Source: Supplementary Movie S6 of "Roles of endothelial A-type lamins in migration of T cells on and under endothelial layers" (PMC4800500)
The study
The authors use siRNA against LMNA to lower A-type lamins (by about half), and so nuclear stiffness, in a mouse endothelial cell layer (bEnd.3). They film activated mouse CD4+ T cells (DO11.10 blasts) moving on top of and underneath the layer, and compare with untreated and control-siRNA layers.

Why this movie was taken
It is the LMNA-knockdown example for T cells that have already passed through the layer and are moving beneath it; a companion movie shows control siRNA. The endothelial layer was grown on a nanogrooved surface and treated with TNF-α and SDF-1α. Live fluorescence, single panel: green, T cells (dye-labelled, CFSE in the matching figure); gray, endothelial nuclei (Hoechst 33342). Endothelial cytoplasm is not labelled. A yellow arrow is drawn on the frames; the caption does not explain it. Printed clock is mm:ss, 00:00 to 08:15 over 34 frames, about 15 s per frame (the methods state 20 s). Scale bar 10 µm.

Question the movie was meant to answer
How do a T cell and an endothelial nucleus with reduced A-type lamins behave when they meet beneath the layer?

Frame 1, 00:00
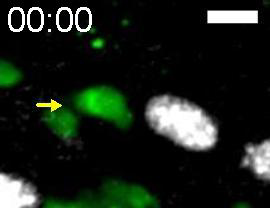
Activated CD4+ T cells that have crossed a TNF-α-inflamed endothelium are crawling in the thin space between the endothelial cells' basal side and the nanogrooved substrate. T cells normally move here by actin-driven protrusion at the front and myosin contraction at the rear, helped by integrin adhesion and chemokine cues such as the SDF-1α supplied. The tallest and stiffest obstacle overhead is the endothelial nucleus, which bulges into its flattened cell. A-type lamins form much of the meshwork under the nuclear envelope that resists deformation, so halving them should make the nucleus yield more easily. The experiment asks whether a T cell then passes beneath it, indents or pushes it, or still turns aside.

No encounter has begun. The CFSE-filled T cell beside the arrow is broad at one end and tapers towards the nearest nucleus, from which about 3 µm separates it; that polarised shape suggests a migrating cell, but one frame cannot establish its direction. The Hoechst-stained nucleus is a smooth oval about 16 µm long with no dent, giving the undisturbed baseline. Other T cells lie nearby, one close behind this one. The unlabelled endothelial cytoplasm fills the dark space, and the T cells' position beneath the layer comes from the authors' description rather than this flat view.

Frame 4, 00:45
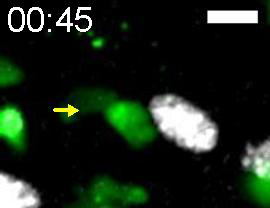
The T cell beside the arrow is crawling toward the lamin-depleted nucleus and has now reached it. Its bright body advances about 6 µm in 45 s, roughly 8 µm/min, which settles the direction left open earlier: the tapered end was the front. That front broadens as it arrives and lies along the near flank of the nucleus, with no overlap yet, so the cell is probing the obstacle's edge rather than passing beneath it.

The small T cell close behind changes form. Its compact body stays in place and shrinks away over the 45 s, while a thin, dim sheet of CFSE-labelled cytoplasm grows beside it and reaches the arrowed cell's rear. A retracting tail of the arrowed cell would shorten, so this is more likely the small cell flowing into a flattened front. It could even be finishing its passage through the layer, since T cells beneath such layers are flatter than those on top (PMC5810271), but that is a guess.

The nucleus's near end recedes by about 1 µm while its far end stays put. This may be early compression, perhaps transmitted through unlabelled endothelial cytoplasm, but it is too small to be sure.

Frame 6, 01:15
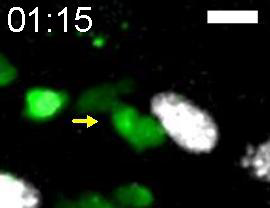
The T cell has slowed at the lamin-depleted nucleus and is working along its flank instead of passing beneath it. Its body advances only about 1.5 µm in 30 s, well under half its approach speed, while its front presses against the nuclear edge and shifts along it. A notch now divides a bright rear from a dimmer front, so the cell is bending or narrowing, probably as actin pushes the front along the obstacle and the bulkier rear catches up. The nucleus stays in place, with its contacted flank perhaps slightly flatter but not clearly dented, so compression remains unproven.

The dim, flattened T cell behind slides forward past the arrowed cell's rear and extends a thin projection toward the nucleus's other end. A brighter T cell crosses open space at roughly 16 µm/min, showing that fast crawling is still possible nearby; the slowdown therefore fits a local obstacle, although this cell's level relative to the layer is unknown.

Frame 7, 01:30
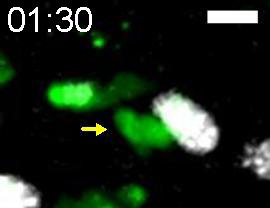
The T cell is again pushing its front into the near flank of the lamin-depleted nucleus. Its leading edge gains about 2 µm in 15 s while its rear moves less than half as far, so the cell lengthens, and the notch and bright rear even out as cytoplasm probably redistributes forward. The front now abuts the nucleus like a wedge, with little or no overlap. The contacted flank looks straighter and slightly set back, which fits mild indentation but remains within frame-to-frame variation; the nucleus as a whole has barely been displaced.

The brighter T cell accelerates to roughly 22 µm/min as it narrows and elongates, closing on the dim cell ahead. A paler region toward its front may be its own Hoechst-stained nucleus, carried ahead of a nucleus-free rear, as is typical of crawling T cells. The dim cell, which was clearly apart from it 15 s earlier, advances a similar distance and is now touched by it, keeping its own much weaker CFSE signal; the two are probably moving in single file.

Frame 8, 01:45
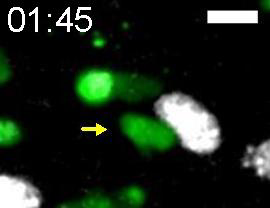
The T cell beside the arrow has stopped gaining ground and is gathering itself against the lamin-depleted nucleus. Its rear draws in by about 1 µm while its front holds its place, so the stretched wedge shortens into a smooth, compact oval. This fits myosin-driven contraction of the rear catching up with a front held at the obstacle. The front still abuts the nuclear flank without clear overlap. The nucleus shifts by only about half a micrometre and keeps its outline, so the mild indentation suggested earlier gains no support.

The brighter T cell shortens and rounds up as its rear advances about 5.5 µm, more than the front of its bright body. It is now pressed against the dim cell, whose thin cytoplasm keeps gliding toward the nucleus's other end, so the two are hard to tell apart where they meet. Another T cell has entered the field behind them.

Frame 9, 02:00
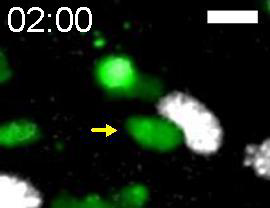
The T cell is now driving into the flank of the lamin-depleted nucleus, and the nucleus is yielding locally. The cell's front and rear each advance by roughly 1 µm, so it moves forward as a compact, blunt body. The touched flank becomes concave around it, set back by about 1.5 µm, while the nucleus's far side shifts only about 0.4 µm. Unequal movement of the two sides points to indentation more than displacement, and is the strongest sign of it so far. The T cell's protrusion and contraction probably supply the force, and reduced A-type lamins could ease the dent, but only the control can show that. There is still no clear overlap.

The brighter T cell veers aside at about 20 µm/min, its body now partly covering the dim cell, whose far tip stays put. That overlap suggests that the two cells are crossing at different levels. Behind them, another T cell elongates as it advances.

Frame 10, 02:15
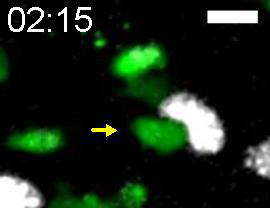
The T cell keeps pushing and the lamin-depleted nucleus folds further around its front. The cell's rear and front each advance by about 1 µm, roughly 4-5 µm/min, so it stays compact and probably couples rear contraction to frontal pushing. The indented flank retreats with the front while the nucleus's far side shifts only about 0.4 µm, narrowing the nucleus at the contact and giving it a bean shape with a dent about 2 µm deep. A dent that persists and deepens across two intervals is unlikely to be flicker. The nucleus is absorbing most of the push by bending, with slight displacement, and the T cell still shows no clear overlap with it.

The brighter T cell lengthens and glides past at about 21 µm/min, leaving the dim cell beside the nucleus's other end. Behind, another T cell is approaching at about 20 µm/min.

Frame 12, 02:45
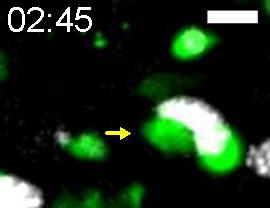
The T cell keeps pressing into the lamin-depleted nucleus and holds it in a crescent. Its body advances steadily at about 3 µm/min, while the Hoechst-stained outline keeps a dent of about 2 µm and the far flank shifts less than 1 µm in 30 s. The nucleus has been nudged by about 2 µm relative to its neighbours since contact, but it is still mostly bending, as expected if its lamina is soft.

In the last 15 s, a bright CFSE-filled lobe about 8 µm across appears around the nucleus's far end, and extra CFSE signal appears at the same moment between the arrowed cell and the nucleus's other end. Nothing labelled was approaching the far end 15 s earlier. The arrowed cell's near-side body has not shrunk, and reaching the far end would require roughly 35 µm/min, so its own front is an unlikely source. A second T cell, or more than one, lying across the nucleus and arriving from another level is more likely; passage beneath is not shown.

The faster T cell moves clear, slowing slightly and rounding behind a small pointed front. The dim cell stays behind, beside the nucleus.

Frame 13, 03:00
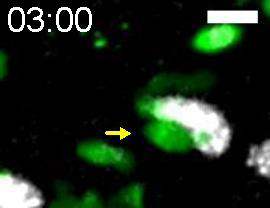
The T cell's body is now mostly held against the lamin-depleted nucleus, moving less than 1 µm in 15 s, but it may be starting to push a front beneath it. A CFSE patch 2-3 µm wide lies just ahead of its front, inside the nuclear outline, exactly where the Hoechst signal falls to about half and is ringed by brighter chromatin. A protrusion pressing a local pit into the nucleus would look like this. It is the best candidate for overlap so far, although thinned chromatin or another cell could contribute.

The nucleus stays concave around the T cell and has begun to stretch, from about 16 to nearly 18 µm long since 02:30, so it is being drawn out lengthwise as well as bent.

The large lobe at the nucleus's far end has vanished. So brief an appearance fits a cell at another level better than a front from the arrowed cell. New CFSE signal overlaps the nucleus's other end, touching both the arrowed and dim cells, so its owner is unclear. The dim cell extends past the nucleus, and the following T cell elongates as it closes in at about 14 µm/min.

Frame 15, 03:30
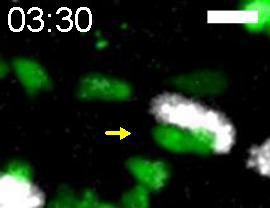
The T cell has resumed forward movement and is probably wedging its front partly beneath the lamin-depleted nucleus. The CFSE patch that lay ahead of it has grown and joined its body, identifying it as the cell's own leading part. The front now reaches about 4-5 µm past the earlier body edge while the rear follows by about 2 µm, stretching the cell to roughly 12 µm. The Hoechst-poor pit has opened into the dent, leaving a faint shelf of chromatin where CFSE and Hoechst overlap, but a flat view cannot place the front below rather than beside a sloping nucleus.

The nucleus gives way strongly in these 30 s. It thins from nearly 9 to about 6 µm where the front sits, lengthens to about 19 µm, some 3 µm longer than before contact, and bends into a hook, while its projected area hardly changes. It is therefore reshaped around the T cell more than pushed away.

The signal at the nucleus's other end was another T cell, now leaving in the opposite direction at about 23 µm/min. It may also have contributed to the far-end lobe at 02:45 while crossing the nucleus, perhaps from above. The dim cell draws in its tapered tail, and the follower passes by.

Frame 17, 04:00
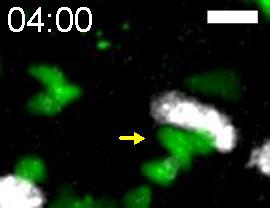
The T cell's push has stalled against the lamin-depleted nucleus. Its wedged front gains almost nothing in 30 s while its rear draws in by about 1 µm, so it is shortening against an obstacle it cannot pass. The CFSE-Hoechst overlap has not spread, so passage beneath looks less likely than at 03:30. The nucleus stays hooked around the stalled front, close to its longest at about 19-20 µm, and barely moves; the dent is being held, neither deepening nor springing back.

In the last 15 s CFSE-rich cytoplasm joins the arrowed cell's rear flank, away from the nucleus. It is most likely the front of the neighbouring T cell that was creeping up and has now made contact, because the joined shape covers no more area than the two cells did separately. A new protrusion of the arrowed cell itself is therefore not shown.

Far behind, the departing T cell, still at about 24 µm/min, meets an oncoming one. Their signals merge, then brighten where they overlap, which suggests they are slipping past each other. The dim cell slides on along the nucleus's far side at about 5 µm/min.

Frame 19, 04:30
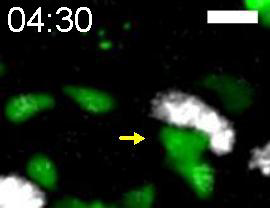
The T cell is backing its wedged front out of the lamin-depleted nucleus, while a neighbour slides past behind it. Its front withdraws by a little over 1 µm in 30 s and the CFSE-Hoechst overlap shrinks, so passage beneath now looks less likely still. The nucleus's hooked end swings slightly toward the T cell, by less than 1 µm, but the nucleus stays about 19 µm long and its dent about 2 µm deep. So easing the push brings little recoil yet, with the T cell still filling the dent.

The neighbour crosses the rear flank at roughly 14-17 µm/min and its signal merges with the arrowed cell's. A weak, speckled Hoechst signal, probably its own nucleus, marks the joint mass's far end as the neighbour; the arrowed cell shows almost none. The two probably only touch, and the neighbour passes a cell that is itself held at the nucleus.

Farther back, the two overlapping T cells separate and keep their opposite headings, supporting slipping past. The dim cell rounds the nucleus's far side at about 7 µm/min.

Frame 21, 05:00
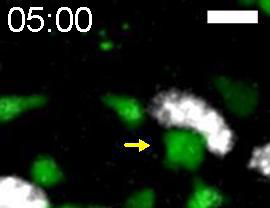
The T cell is no longer driving into the lamin-depleted nucleus. It sits in the dent as a compact, blunt body about 8 µm across, its front having withdrawn by a little under another micrometre. This small withdrawal, with no renewed CFSE-Hoechst overlap, gives no support for passage beneath. The nucleus still curves around the cell, with little further recoil, so the dent outlasts the strongest push; whether the cell still loads it or the soft nucleus relaxes slowly cannot be told.

The neighbour pulls away, first joined by a thin neck and then clear of the arrowed cell, with a tapered tail that is probably a retracting rear. The arrowed cell keeps the size it had before they touched, so neither took cytoplasm from the other.

Another T cell nears the nucleus's other end. Its front covers about 4.5-5 µm, then only 1 µm in the next 15 s as its rear catches up and its bulk turns toward the arrowed cell. It may be sensing the nucleus or the endothelial cytoplasm around it.

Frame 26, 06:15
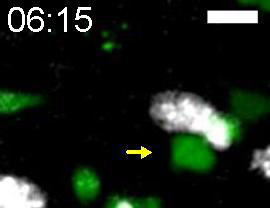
The arrowed T cell is edging out of the dent and sliding along the lamin-depleted nucleus instead of passing beneath it, while a second T cell crosses the nucleus from end to end. The arrowed cell's front withdraws by about another 1 µm as its body shifts 1-2 µm toward the hooked end, slow enough to suggest turning aside. The hook shortens by about 1 µm, the dent becomes shallower and the nucleus thickens again. This recoil as the load eases fits partly elastic bending, although the crossing cell's signal blurs part of the outline.

The T cell that hesitated at 05:00 enters the nucleus's other end within 15 s. Its CFSE signal sweeps along the nucleus at roughly 15 µm/min, now emerging at the far end, and causes no comparable dent or displacement. It is therefore probably crawling over the endothelial cell, though easy passage beneath a soft nucleus cannot be excluded in this flat view. The crossing also makes a passing cell more plausible for the lobe at 02:45.

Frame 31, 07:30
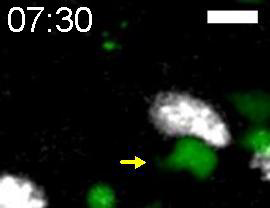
The arrowed T cell is repolarising beside the lamin-depleted nucleus, with protrusions now on opposite sides and almost no net movement. From about 06:45 its side away from the nucleus becomes notched: a lobe pushes out about 1-2 µm past the hook. At the same time the opposite end draws out into a faint taper whose tip has moved nearly 3 µm outward since 06:15, toward the nucleus's broad end. A passive rear left behind would not extend while the body stays still, so the taper is probably a thin second protrusion. Actin assembly may have moved from the blocked front to these less obstructed sides. The cell's top still sits in the dent, so it has not yet left, and no CFSE-Hoechst overlap returns to suggest passage beneath.

The nucleus thickens by roughly another 0.5-1 µm and its dent becomes shallower, but a concavity of about 1 µm remains around the cell. Its broad end is back to its original width while the hooked end stays thin. Recovery is therefore gradual and uneven, at least while contact persists.

The crossing T cell clears the far end by 07:15. It first stretches with its rear lingering at the nuclear tip, then retracts that rear and overlaps the next nucleus. It leaves no visible dent, consistent with passage above, though its level remains unproven.

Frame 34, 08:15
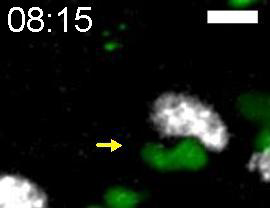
The arrowed T cell is resolving its two competing fronts, now building along the near flank toward the nucleus's broad end. The faint taper seen at 07:30 advances its tip by about 3 µm in 45 s and fills with CFSE-rich cytoplasm into a broad lobe. The lobe beside the hook withdraws by about 2 µm, leaving the cell about 13 µm long. Actin assembly has probably won out on the new side while myosin retracts the other, as happens when competing fronts resolve.

The bulk of the cell still fills the dent, and the lamin-depleted nucleus keeps its bean shape almost unchanged, about 17 µm long with a dent of 1-1.5 µm, so recovery has stalled at least under continued contact. By the movie's end the T cell has indented this nucleus without clearly passing beneath it; whether lamin loss made that easier needs the control.

A large blurred CFSE-labelled cell appears only at 08:00, probably at another level.

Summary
Activated T cells crawl between a TNF-α-inflamed endothelium and its substrate, probably by actin protrusion in front and myosin contraction behind. Endothelial nuclei obstruct this thin space, and A-type lamins normally stiffen them. The arrowed T cell approached a smooth, oval, lamin-depleted nucleus at about 8 µm/min and reached it by 00:45. It slowed and probed the flank, then from 02:00 pushed in at 3-5 µm/min. The nucleus bent into a bean with a dent about 2 µm deep. Between 03:00 and 03:30 the T cell's front overlapped the Hoechst signal, filling a Hoechst-poor pit, the only hint that it was wedging beneath. Over the same period the nucleus thinned from nearly 9 to 6 µm at the contact and stretched from 16 to 19-20 µm, becoming a hook. The T cell stalled by 04:00 and backed out from 04:30. The nucleus then shortened, thickened and lost part of its dent. From 06:45 the T cell extended fronts on both sides, and by 08:15 the one toward the nucleus's broad end had won; the cell was still in the dent. Other T cells passed nearby at about 15-25 µm/min.

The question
The movie answers partly. The T cell pushes into the nucleus's side and the nucleus deforms: oval at 00:00, concave from 02:00, longest and most hooked at 03:30-05:00, still bean-shaped at 08:15. It is also nudged about 2 µm relative to its neighbours by 02:30 and ends close to its starting place among them, once slow drift of the field is allowed for. The T cell neither clearly passes beneath nor leaves. The overlap at 03:00-03:30 could mean partial entry beneath, but a flat view cannot show depth.

The companion control (Movie S5) behaves differently. There the T cell touches a nucleus by 00:15, leaves a dent of about 1 µm at most, barely above the outline's usual 0.5 µm variation, turns along the flank by 01:00 and is clear of it by about 02:15, while the nucleus keeps its length. The contrast fits softer nuclei after lamin loss, and the same group describes nuclei as much stiffer than cytoplasm and as guides for T cells beneath the layer (PMC5810271). But it is one encounter each, with nuclei of different shape, so it cannot prove that lamin loss caused the yielding or that this nucleus was effectively depleted.

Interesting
First, the dent outlasts the strongest push by minutes and recovers unevenly: the broad end regains its width while the hooked end stays thin. In pulled fibroblast nuclei, viscous flow depends mostly on lamin A (PMC7175345), so slow or incomplete recovery is plausible, but the T cell still occupies the dent. Filming recovery after the T cell leaves or is removed, in knockdown and control layers, would test this.

Second, another T cell crosses the same nucleus between about 05:15 and 07:15 without a comparable dent. In Movie S3, T cells on the luminal side likewise cross a lamin-depleted nucleus without lasting deformation, so this one probably travels above the layer and level may decide whether a nucleus is an obstacle. My confidence is moderate; confocal z-stacks with labelled endothelial membrane would settle it.

Third, the blocked T cell grows one lobe beside the hook and another on the opposite side, then keeps only the second. Competing fronts may let it sample routes around an obstacle. The shape change is clear, the mechanism a guess. F-actin and myosin reporters in the T cells, with Arp2/3 or myosin inhibition, would test it.

